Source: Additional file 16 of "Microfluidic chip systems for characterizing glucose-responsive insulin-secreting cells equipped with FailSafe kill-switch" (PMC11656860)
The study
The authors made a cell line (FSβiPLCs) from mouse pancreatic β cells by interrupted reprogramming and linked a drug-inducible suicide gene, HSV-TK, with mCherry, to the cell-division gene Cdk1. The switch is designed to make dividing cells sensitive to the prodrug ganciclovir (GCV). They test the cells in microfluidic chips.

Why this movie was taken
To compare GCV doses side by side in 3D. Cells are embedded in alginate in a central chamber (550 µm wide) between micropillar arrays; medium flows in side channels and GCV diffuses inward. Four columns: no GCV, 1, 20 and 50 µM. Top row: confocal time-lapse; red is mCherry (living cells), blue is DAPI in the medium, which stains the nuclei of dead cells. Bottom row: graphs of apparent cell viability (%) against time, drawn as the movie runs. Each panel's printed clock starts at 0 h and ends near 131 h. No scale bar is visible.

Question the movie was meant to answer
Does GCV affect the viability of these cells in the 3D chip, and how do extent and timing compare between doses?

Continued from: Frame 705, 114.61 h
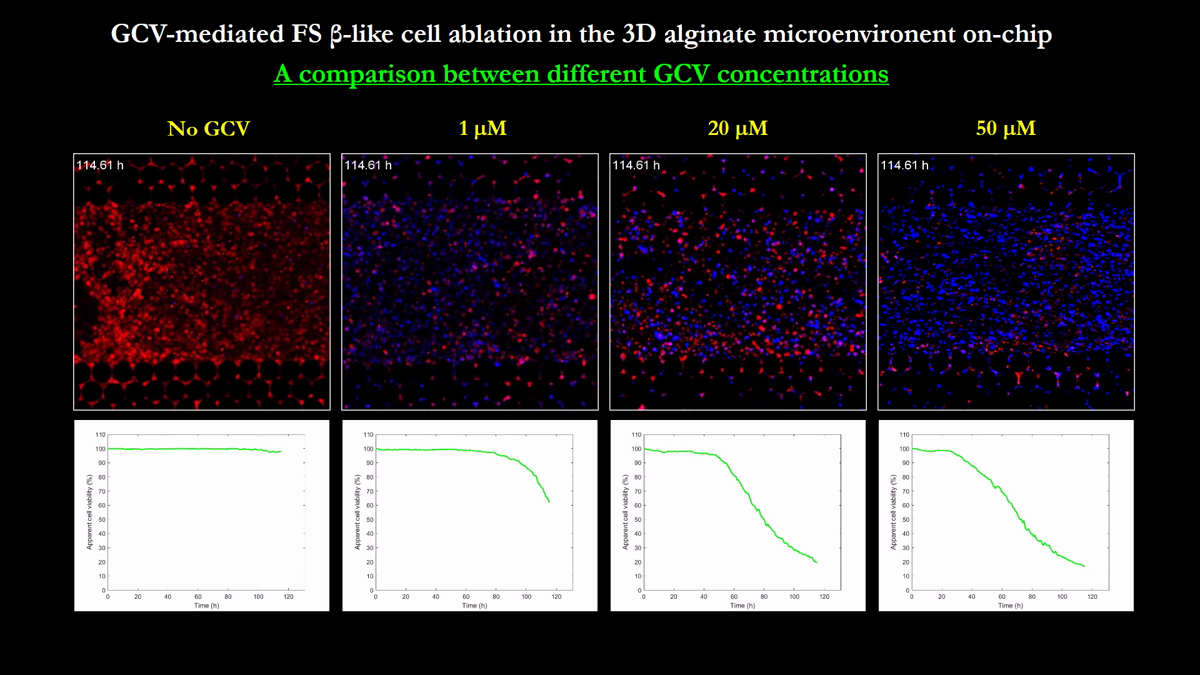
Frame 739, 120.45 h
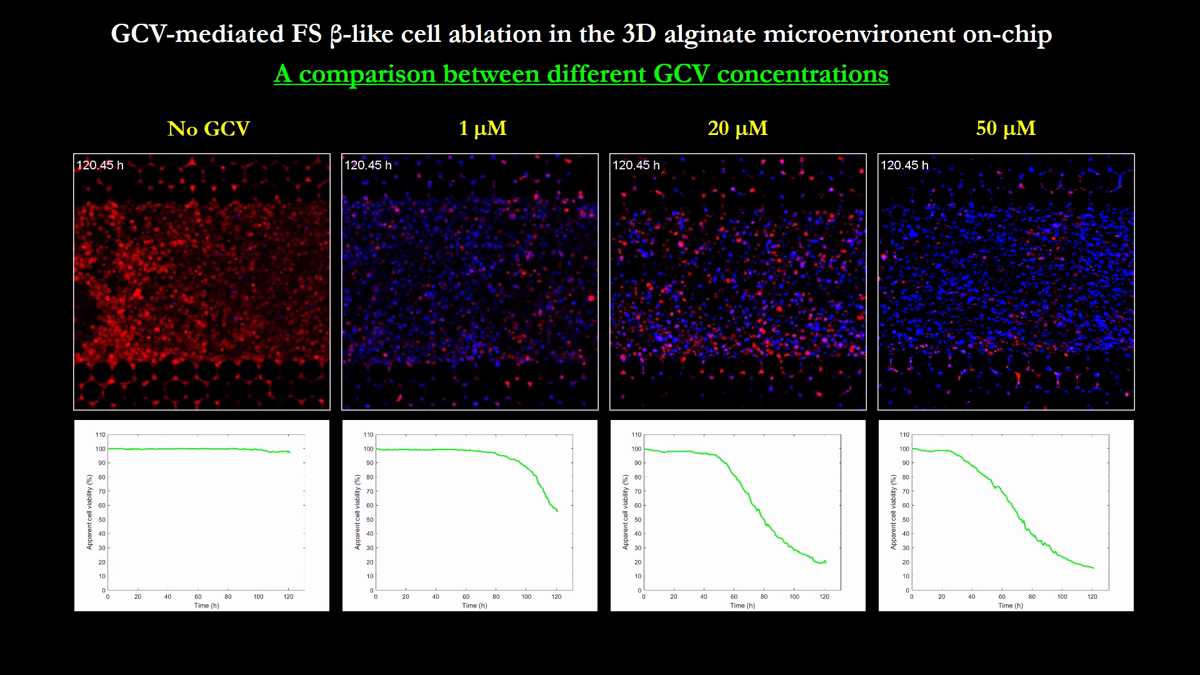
Cells are still losing their membranes at every GCV dose, although the viability curves are flattening. The 1 µM curve falls from about 63% to 56%, near 1% per hour and half the earlier pace, but the cells themselves show no slowing: DAPI-positive nuclei climb from about 380 to 460 and mCherry-positive cells drop by about a quarter. The graph therefore does not show that low GCV spares half the cells. The remaining mCherry-bright cells lie mainly toward one end of the chamber, while DAPI dominates the other end; local differences in cycling or HSV-TK could explain this, as could uneven staining.

At 20 µM the curve sits near 20%, yet DAPI-positive nuclei rise from about 335 to 410 while the number of mCherry-positive cells hardly changes. More of these cells now carry both signals, and more than chance overlap predicts, so dying cells are keeping mCherry and probably still being scored as live.

The 50 µM cells slip only from about 17% to 16%, while about 65 more nuclei become DAPI-positive. Their few mCherry-positive cells persist, some perhaps slow-cycling or low in HSV-TK, others dead with reporter left.

Untreated cells stay near 98%.

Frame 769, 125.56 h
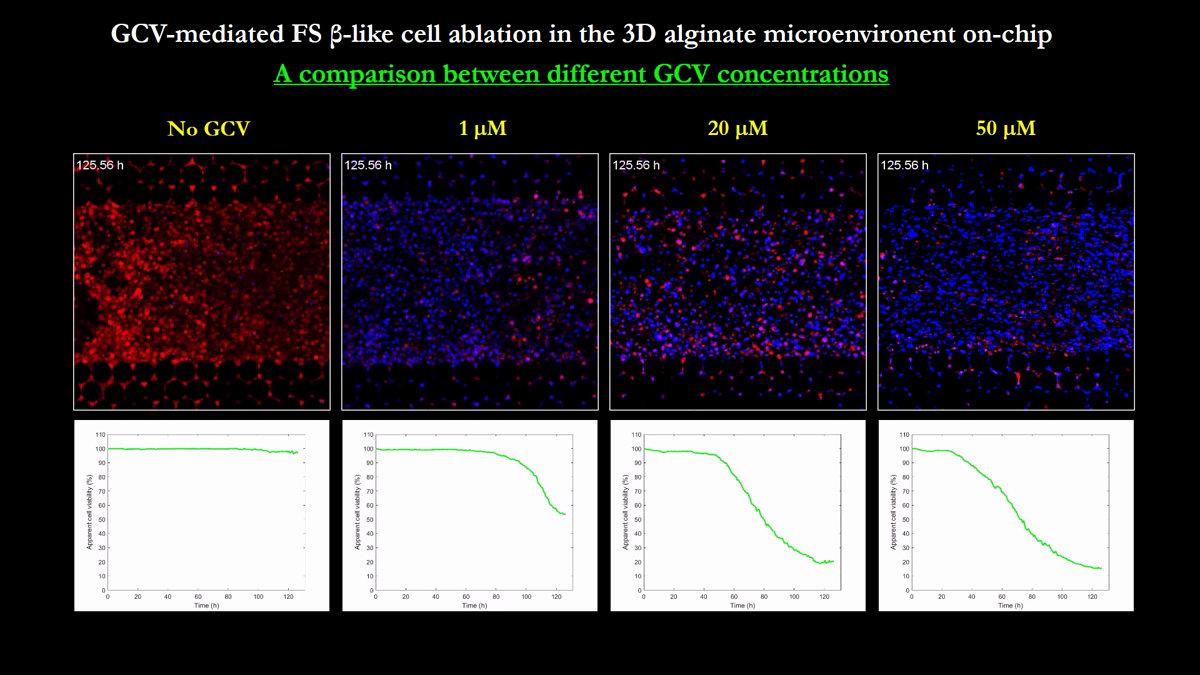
Killing goes on at 1 and 20 µM behind almost flat curves. The 1 µM graph slips only from about 56% to 54%, but DAPI-positive nuclei rise from about 460 to 545 and mCherry-positive cells fall by nearly a third, leaving mCherry-bright cells mainly toward one end of the gel. This plateau therefore does not show cells that have escaped by stopping division or diluting the drug. More likely the measure accepts very dim or dying mCherry cells as live.

The 20 µM cells hold at about 20–21% on the graph while their DAPI-positive nuclei rise from about 410 to 490. The number of mCherry-positive cells stays the same, and the share that also carries DAPI rises from about 40% to 50%, roughly twice what chance overlap would give. Membranes are failing in cells that have not yet lost their reporter, so mCherry lags behind death here and the 20% floor is not all live cells.

At 50 µM little is left to change: viability holds near 16% and DAPI-positive nuclei barely increase. Untreated cells stay near 97–98% with only about a dozen DAPI-positive nuclei, so the late staining in the treated gels does not come from time on chip alone.

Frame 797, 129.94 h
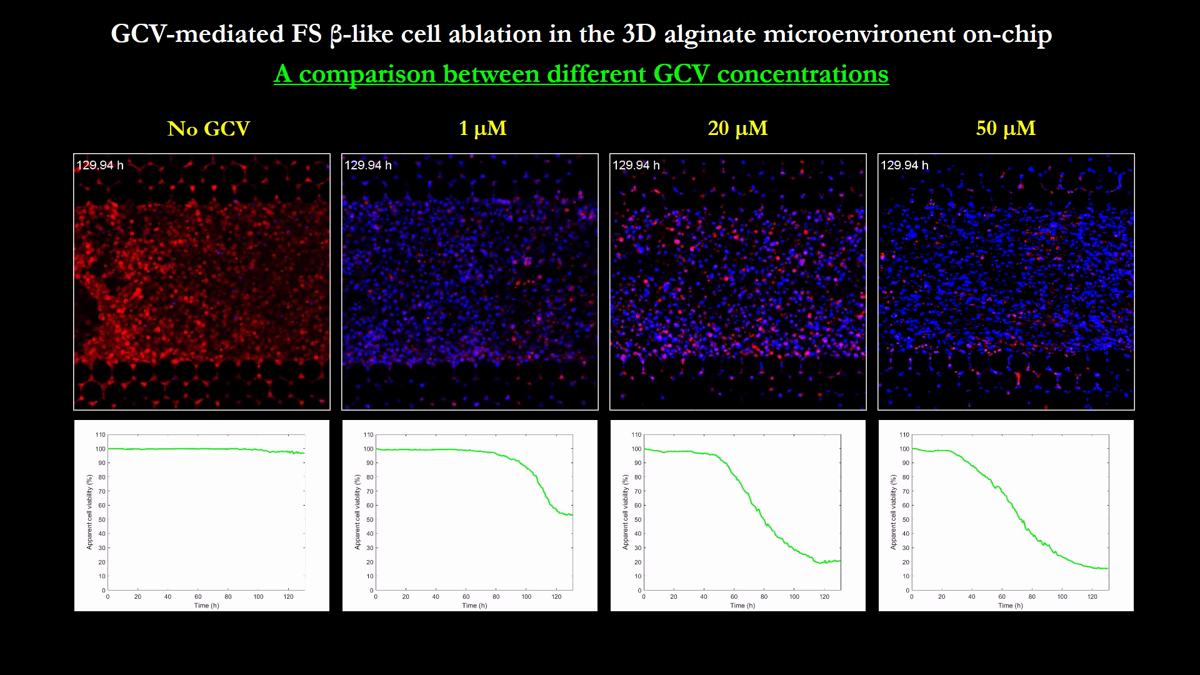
The viability curves have stopped, but the cells at 1 and 20 µM have not. The graphs hold at about 53% at 1 µM, 21% at 20 µM and 16% at 50 µM, against about 97% untreated. Meanwhile DAPI-positive nuclei still rise from about 545 to 605 at 1 µM and from about 485 to 555 at 20 µM, with a smaller gain, to about 630, at 50 µM. By DAPI the 1 µM gel is now nearly as full of dead nuclei as the 50 µM gel, so its 53% is not believable as a surviving fraction.

GCV exposure thus comes with death at every dose, and a higher dose brings it forward. The curves turn down at roughly 25, 45 and 80 h for 50, 20 and 1 µM, while rising DAPI counts put the lower two earlier, near 35 and 50–60 h. How many cells each dose finally kills is much less clear.

The mCherry that remains is a poor guide to survival. At 20 µM most mCherry-positive cells now overlap DAPI, well beyond chance. The mCherry-positive, DAPI-negative remainder could have little HSV-TK or cycle slowly, and regrowth after GCV washout would test whether any are viable.

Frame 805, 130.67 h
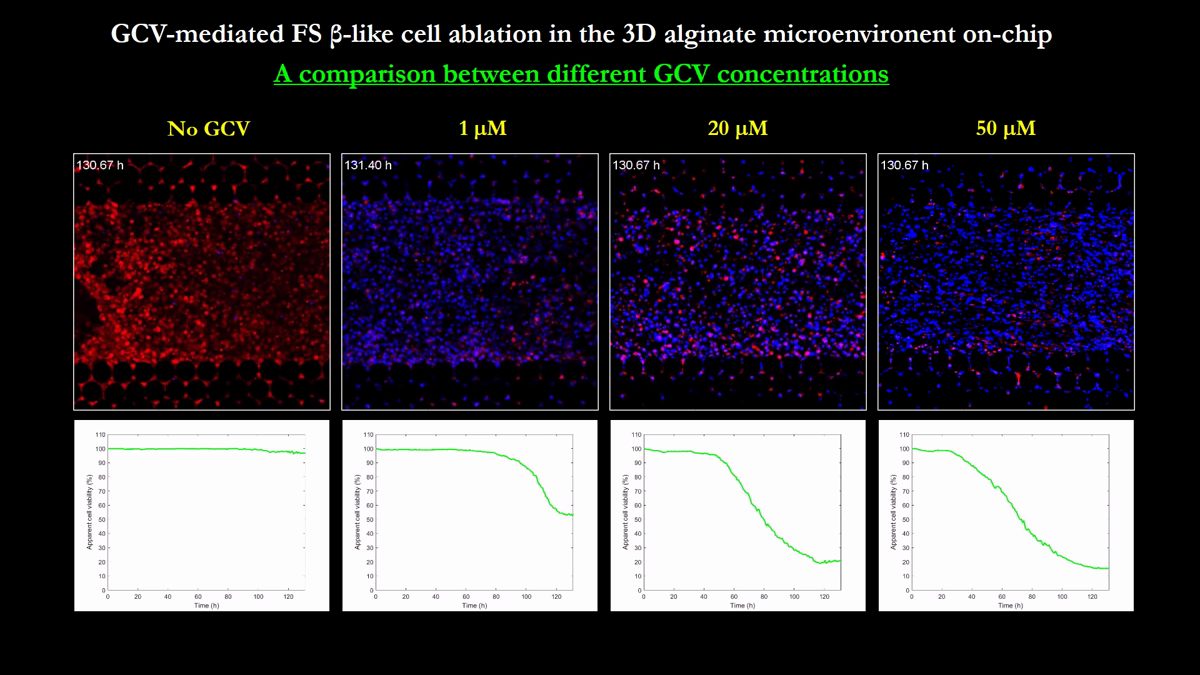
The cells do not visibly change state in this last hour or so: apparent viability holds at about 97% untreated, 53% at 1 µM, 21% at 20 µM and 16% at 50 µM, and counts of DAPI-positive nuclei and mCherry-positive cells are steady in all the treated gels. So short a stretch cannot show whether killing has ended or survivors can regrow.

The mCherry-positive cells that persist are a mixture. Allowing for chance overlap, about half of those at 20 µM, somewhat fewer at 1 µM and about a quarter at 50 µM also hold DAPI, so they are probably dead cells retaining reporter. The others, sealed and still mCherry-positive, may be resistant or slow-cycling. The 1 µM gel remains the clearest conflict: DAPI marks about as many nuclei as at 50 µM, yet the graph scores over half as viable.

I attributed the killing to GCV at every dose; the healthy untreated cells support that, but with one chamber per dose shown, unequal starting populations and no HSV-TK-negative cells, the exact onsets and the switch's specificity need other evidence.

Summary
The cells' kill-switch ties HSV-TK and mCherry to Cdk1, so dividing cells should activate GCV and die when it enters replicating DNA; the movie shows the deaths, not these steps. At 0 h most cells in all four chambers were mCherry-positive and few had DAPI-stained nuclei. A long lag followed, then asynchronous, scattered membrane failure with no front from the channels. The curves turned down at about 25 h at 50 µM, 45 h at 20 µM and 80 h at 1 µM; DAPI-positive nuclei began to rise earlier at the lower doses, near 35 and 50–60 h. By 43.80 h viability was 84% at 50 µM and about 96% at 20 µM; by 93.44 h it was 27% and 34%, with the 1 µM cells still at 91–92%. The 1 µM cells then fell steeply, to 56% by 120.45 h. By about 131 h the curves had flattened near 53%, 21% and 16%, against 97% untreated, but DAPI-positive nuclei kept rising at 1 and 20 µM until about 130 h. Small molecules should cross this gel in minutes, so the lag is probably set by drug activation and cell cycling.

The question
Yes: GCV-treated cells lost viability at every dose, while untreated cells stayed near 97% (130.67 h). Higher doses killed earlier: 43.80 h separates 50 from 20 µM, and 93.44 h separates both from 1 µM. The movie answers clearly for the ranking of onset and the contrast with no drug. It does not settle final extent. The graph behaves roughly like mCherry area over mCherry plus DAPI area, not a cell count, and the companion movies report areas on very different scales for the four chambers. By the end about 610 nuclei are DAPI-positive at 1 µM, 555 at 20 µM and 625 at 50 µM, so the 53% plateau at 1 µM probably overstates survival. One chamber per dose is shown and starting populations differ (0 h). Without HSV-TK-negative cells, it cannot show that killing requires the switch.

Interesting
First, untreated cells dim in mCherry by about a third at the end of the chamber away from the gel gap between 0 and 120.45 h, while those by the gap and among the micropillars do not, and few take up DAPI. Uniform bleaching would not spare one end. Crowded cells may be leaving the cycle and lowering Cdk1, which would also make them less GCV-sensitive; tilt or focus could look similar. EdU labelling and a constitutive second reporter would separate these.

Second, mCherry and membrane state come apart. At 50 µM mCherry shrinks well before DAPI appears in numbers (14–44 h), as if the reporter falls before death. At 20 µM about half the mCherry-positive cells at the end also hold DAPI, beyond chance overlap, so dead cells can keep it. I am confident of the second, less of the first, because focus could contribute. A remainder is mCherry-positive and DAPI-negative; washout and regrowth, HSV-TK staining and sequencing would test whether it is resistant.

Third, the 1 µM gel ends with about twice as many DAPI-positive nuclei as it had visible mCherry-positive cells at 0 h. Cells may have multiplied during the lag, or dim cells may have died too, through a little HSV-TK or through phosphorylated GCV passed by neighbours, as in other HSV-TK systems (PMC8685296). Detection differences between the two signals could inflate the ratio. Mixing in labelled HSV-TK-negative cells, with single-cell tracking, would test it.

